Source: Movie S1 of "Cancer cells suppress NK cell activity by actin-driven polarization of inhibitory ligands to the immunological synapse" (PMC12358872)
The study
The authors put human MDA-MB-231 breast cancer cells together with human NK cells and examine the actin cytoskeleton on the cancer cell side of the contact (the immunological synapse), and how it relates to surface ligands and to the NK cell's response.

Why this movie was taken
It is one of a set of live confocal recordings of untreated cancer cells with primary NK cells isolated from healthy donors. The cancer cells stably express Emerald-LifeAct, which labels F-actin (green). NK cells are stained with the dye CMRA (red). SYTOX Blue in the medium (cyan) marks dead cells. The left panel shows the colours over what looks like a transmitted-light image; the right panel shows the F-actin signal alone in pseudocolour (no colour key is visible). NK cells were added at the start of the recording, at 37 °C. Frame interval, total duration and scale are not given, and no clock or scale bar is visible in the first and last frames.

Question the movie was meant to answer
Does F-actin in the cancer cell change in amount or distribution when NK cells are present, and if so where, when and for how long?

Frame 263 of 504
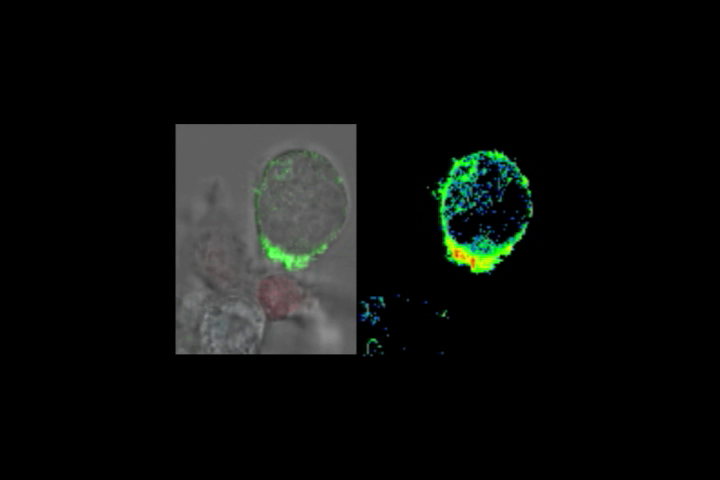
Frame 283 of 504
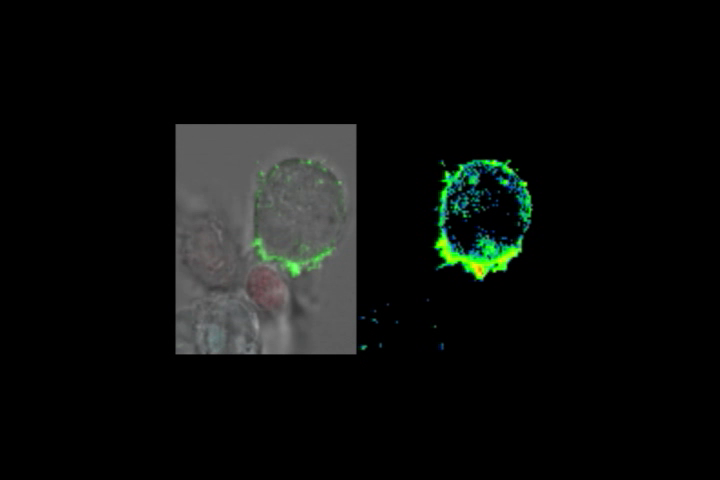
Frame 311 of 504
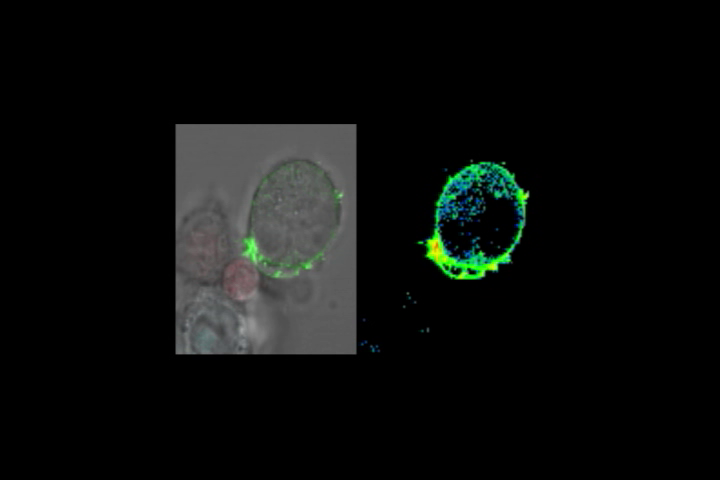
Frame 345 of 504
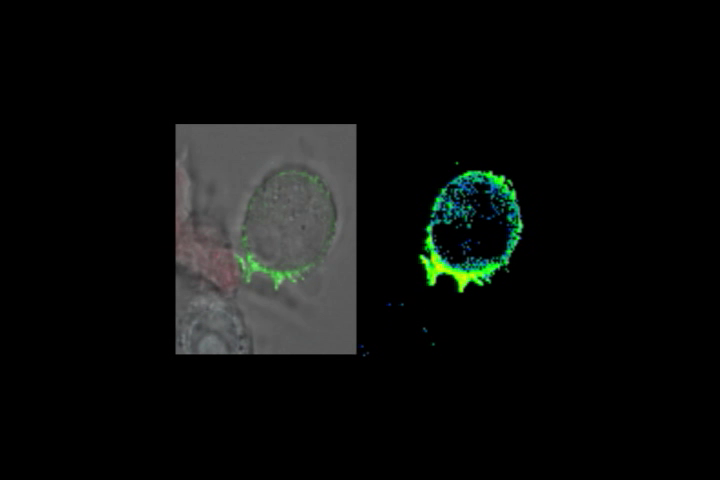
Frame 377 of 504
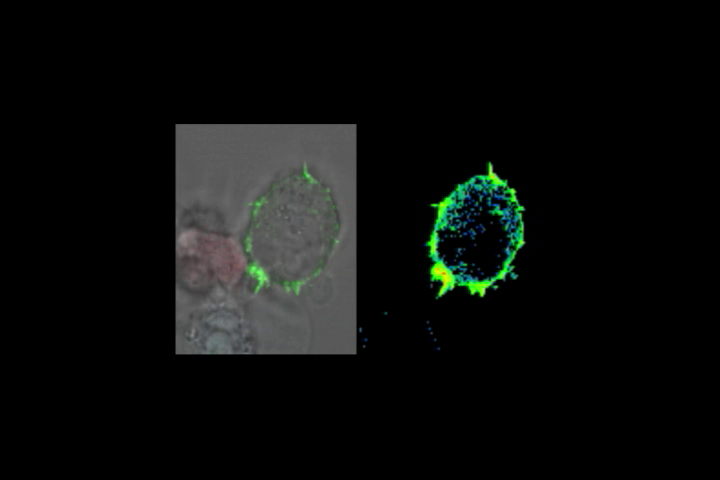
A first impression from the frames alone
The strongest actin layers form across a gap, after an NK cell has let go. Seen: after the large pear-shaped NK cell peels away (about frame 244), LifeAct signal spreads onto the vacated flank and the cap becomes the strongest of the movie by frames 259-263. After the NK tip pulls back at frame 402, the flank refills into an extensive layer by frame 408 and a dense focus by frame 416. The response also wanes at frame 503 with an NK cell close, and the earlier measurement over frames 330-503 found no overall correlation between gap and LifeAct. Inference: the cell may respond to release, as a rebound from local exclusion or a repair of cortex or membrane, or it may keep a delayed memory of contact. In both cases another NK cell is near, and out-of-plane contact is possible.

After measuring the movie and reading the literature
Cancer-cell actin cap briefly outlasts NK withdrawal
In one breast cancer cell, the actin cap facing killer cells was already strong before one of them left and stayed strong for about four minutes across a visible gap, and nothing measured shows that being let go caused it.

No test I could run supports a response to release, and the decisive ones (volume imaging, a damage or calcium reporter, a controlled retraction) cannot be run on this film. The claim rests on one complete release and one brief tip withdrawal, in one cell.

The movie holds 106 real images, about 67 s apart by the clock in SI Fig. S1A. Near frame 243 a large NK cell peels off the lower right. For four images, about four minutes, a strong cap stands at the bottom pole with 12-17 px of visible gap to the nearest stained NK cell. That part of the observation is right.

The rest narrows. The cap was already at 685 during an earlier contact, against 566-693 across the gap. Its maximum (825, 802) comes at frames 267-272, when a second NK cell is 1 px away. Strongest across a clear gap is thus 0 of 2 events. The vacated flank rises from 55 to about 202 but does not exceed its earlier 286, and it had begun to fade before that NK cell arrived. In the second event the tip withdraws only 3-4 px, and the dense focus at frame 416 faces a returned tip.

Some numbers favour the first reader. The cap mean climbs from 472 before release to 608 across the gap, and the arc reads 744 in one image after the tip withdraws. But the rise at release is matched or beaten at 10% of all times, 30% in the other readout, and the detachment test is null (p=0.37, 0.20).

My first alternative, that the next contact brightens the cap, is not proven either: peak against gap gives p from 0.10 to 0.50, and around event 1 gap images are not dimmer than touching ones.

In Movie S3, 1 of 3 dissociations shows a rise, in its last frame; one fades slowly and one falls. Movie S2 shows no rebound by eye, and Movie S4 has no survivor. The dying cells of SI Fig. S1E-F show no cap.

What is seen is persistence for minutes past one departure. Cause, out-of-plane contact and generality are untested. The source paper, which prints this cell, says actin persists until detachment; the leukaemia paper says the same of the whole interaction. What is left as new is a small tail on that statement. I would not pursue it without volume imaging.

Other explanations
1. Release-triggered rebound, or cortical or membrane repair: about 10%. For: step 535 to 693 at u51, flank refill, u85, Movie S3 contact 3. Against: rise not unusual, detachment test null, flank average below its earlier level, Movie S3 contacts 1 and 2. Needs a damage or calcium reporter; cannot be run.
2. Boost by the next NK contact: about 45%, compatible with the best explanation. For: two highest images (825, 802) have a 1 px gap and touching protrusions. Against: peak-versus-gap correlation not significant; gap images in u40-65 are not dimmer.
3. Contact never lost, NK membrane out of plane: about 35%, compatible. For: dim unfocused material near the pole. Against: none visible in plane. No z-stack.
4. Local exclusion or flattening under the pear NK cell and passive refill (flank only): about 45%. For: 286 to 55 to 202 in both readouts. Against: decline to 121-177 preceded close approach; one arrival only, p=0.022 and 0.058 on two neighbouring sectors.
5. Clipping, focus or display contributes to the apparent peak: about 25%. For: clipped pixels, and f258 ranks differently by readout. Against: u56-57 are high in both.

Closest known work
Nearest: PMC12358872 (source, opened). Same cell and cap; says actin persists until detachment. Left over here: about four minutes of persistence past one release, in one cell.
PMC8181408 (opened, passages): same response in leukaemia cells, immediate and lasting the whole interaction; nothing after release in the passages read.
PMC11458426 (opened, passages): response rapid, with no later switching; here one flank dipped beside a high cap, one event.
PMC10585106 (opened, passages): calls a synaptic actin and membrane-repair link speculative.
PMC6563383, PMC8012622: opened, passages; nothing on release found.
PMC8410835: abstract only; reversible sublethal T-cell hits, not actin after release.
Searches on detachment timing found no direct match.

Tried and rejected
First segmentation discarded: cropped cell top, u54 mis-segmented; redone. Left-panel green minus mean of red and blue replaced by green minus blue and decoded pseudocolour, since red dye lowers the first. Lagged correlation rejected, sign depends on window. My own claim that the next contact brightens the cap was tested and dropped to a rival. Event test kept but only 3 detachments, two of them neighbouring sectors of one release. Gaps use thresholded red dye, so faint NK membrane is missed; pseudocolour decode assumes an evenly spaced key.

